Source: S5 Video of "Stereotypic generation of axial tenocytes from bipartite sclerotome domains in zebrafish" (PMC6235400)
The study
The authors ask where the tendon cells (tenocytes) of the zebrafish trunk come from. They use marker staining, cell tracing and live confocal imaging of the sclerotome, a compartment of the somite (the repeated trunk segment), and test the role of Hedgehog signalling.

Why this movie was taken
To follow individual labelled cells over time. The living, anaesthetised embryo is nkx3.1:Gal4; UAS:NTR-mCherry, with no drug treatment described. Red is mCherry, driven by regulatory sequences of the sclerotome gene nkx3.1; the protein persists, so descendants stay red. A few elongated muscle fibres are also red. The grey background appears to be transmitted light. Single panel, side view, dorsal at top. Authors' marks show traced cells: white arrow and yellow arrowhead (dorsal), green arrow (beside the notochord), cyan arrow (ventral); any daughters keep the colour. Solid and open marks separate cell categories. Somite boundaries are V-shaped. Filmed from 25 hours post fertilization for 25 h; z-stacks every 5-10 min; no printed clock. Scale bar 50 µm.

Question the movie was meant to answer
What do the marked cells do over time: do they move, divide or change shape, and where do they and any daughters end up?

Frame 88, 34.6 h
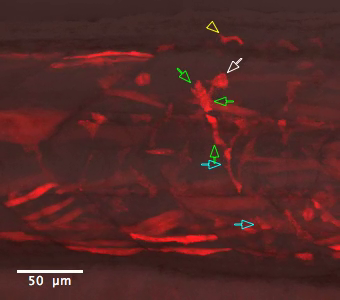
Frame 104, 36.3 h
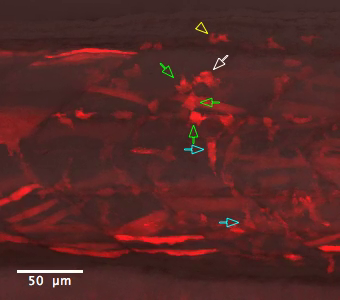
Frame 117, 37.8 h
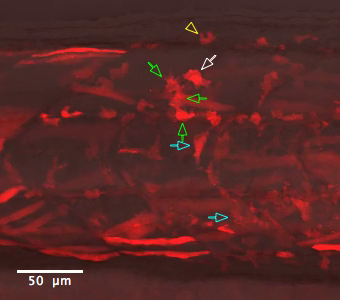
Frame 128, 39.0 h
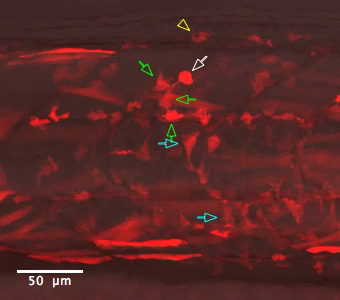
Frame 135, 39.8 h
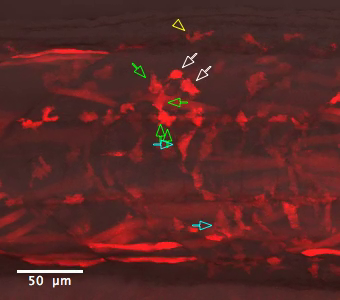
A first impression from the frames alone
Division axis relative to the boundary matches whether sisters share a final mark. Seen: two divisions cut across the dorsal boundary arm in projection. The upper green cell at about 34.5 h has its sisters placed dorsal-anterior to ventral-posterior, roughly perpendicular to the arm. The white cell at 39.1-39.2 h has a similar steep axis. Both give divergent outcomes: one branch on the chain ends solid, the other off the chain ends open. The uppermost green division at 45.3 h and the climbing cyan division at about 46.0 h run more nearly along their chain, and both daughters end solid. Inference: spindle orientation may place one daughter on the boundary and the other off it, so fate splitting could be decided by geometry at mitosis. The notes treated sister divergence as local position but did not link it to division axis. There are only four cases, in projection, and sisters re-spread afterwards.

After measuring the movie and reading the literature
Division angle and sister fate at muscle boundary
In one zebrafish embryo, four traced divisions of future tendon and connective-tissue cells sort by angle (two across the muscle boundary gave mixed outcomes, two at lower angles gave only tendon-marked cells), but tendon cells were identified partly by position, so this may only restate where the cells were born.

What cannot be tested comes first. This is one projected embryo with no independent tendon marker, so whether division angle causes fate is open.

The first reader noted that two divisions crossing the dorsal boundary arm had mixed outcomes, while two running more nearly along it gave only solid-marked cells. All four are real. Sister axes at first separation were 124-129 deg (upper green), 131-135 (white), 57-67 (uppermost green) and 70-71 (cyan); the arm runs at about 36-45 deg in brightfield and 23-41 deg in the final chain. So 2 of 4 cross it, one follows its chain and one is oblique. Upper green's "sisters" are branches, since both divide again. Adding the two other marked divisions measured there, 4 of 6 fit: one parallel to the arm and one crossing its direction each gave two open cells, both away from the boundary.

The likeliest account is position and timing. The authors called tendon cells by position on the junction and by processes, so a division along an occupied boundary almost guarantees two tendon calls. The crossing pair divided at 34.5 and 39.1 h, before the V is filled at about 42 h; the others at 45-46 h. The upper green parent sat about 8-11 um off the boundary; its daughters were born about 3-6 and 12-15 um away, and the near one reached it by frames 104-106 (hand-read and extrapolated line).

Cell shape explains the angles only partly. Of 11 elongated parents, 8 divided within about 20 deg of their long axis and 3 did not. Both unmarked cells on chains divided near the chain direction, but one was not stretched along it beforehand.

Against angle as decider, white turns from 133 to 176 deg, nearly parallel to the arm, and its open sister ends 5-6 um off the chain. A perfect match of four has a chance of 1 in 6, and the cases are related by lineage. In S4 one division runs along the boundary as judged by eye and gives two solid daughters; the structure tensor at that cell disagreed. S1 cannot test it. The contrast repeats in 0 of 2 movies.

The passages and figures examined (Figs 4-6, S6) report these lineages without division angles. Nearest is work measuring mitosis angle around skin condensates. What remains new is a small, confounded lead, worth a 3D test with a marker independent of position.

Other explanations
1. Division angle causes the split by putting one daughter on the boundary (about 10%). For: 2 of 2 crossing divisions are mixed; the upper green near sister takes the boundary. Against: white turns about 43 deg to lie nearly parallel to the arm and still has different marks; 1 division parallel to the arm gave two open cells; no perturbation.
2. Chance (about 16% as sole cause). A perfect 2/2 match arises 1 time in 6, or 1 in 10 with S4 white added. Cases are not independent (uppermost green is a daughter of upper green) and were chosen after seeing outcomes.
3. Projection or marking artefact (about 4% as sole cause). Angles are 2D; the open white sister is rounder, dimmer and only 5-6 um off the chain, so depth or shape may have set its mark.
4. Unequal inheritance of a determinant: untestable here; no evidence for or against.

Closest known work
PMC10553821 (opened, passages) is nearest: in embryonic skin, mitosis angle was measured relative to the nearest dermal condensate; division plane aligns with tissue tension, and newborn daughters migrate and enter condensates. Same: division geometry and daughter recruitment. Left as new: the tissue, and angle set against sister concordance at a muscle boundary, on 4 chosen divisions.
PMC6235400 (source; opened, passages and Figs 4-6, S6): same cells and mixed lineages; no angles found.
PMC7619237 (opened, passages): interphase shape sets mitotic symmetry and daughter state in endothelial and other mesenchymal-like cells, including zebrafish. Differs: extent of rounding and partitioning, not orientation to a boundary.
PMC12425304 (opened, keyword search): guidance of these precursors; division terms appeared only in its references.
PMC4872764 (abstract opening only): long axis predicts division axis in 3D matrix.
PMC6592681, PMC6959978 (abstract openings only): parallel and perpendicular divisions and fate, and reorientation after anaphase, in mouse epidermis.

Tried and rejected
A fate rule from angle alone: rejected (second upper green is parallel but open/open). A strict long-axis rule: weakened, 3 of 11 exceptions. Whole-field phase correlation for drift: its -36 px is far below the movement visible in muscle fibres. S4 brightfield structure tensor: 152 and 141 deg at the cell itself, against its 36-41 deg division; only some neighbouring points gave 37-46, and others 27, 101 and 168, so the S4 boundary direction rests mainly on the visible line by eye. Automatic mitosis detection: too many false candidates; 8 unmarked divisions picked by eye instead. S4 cyan axes: too dim.

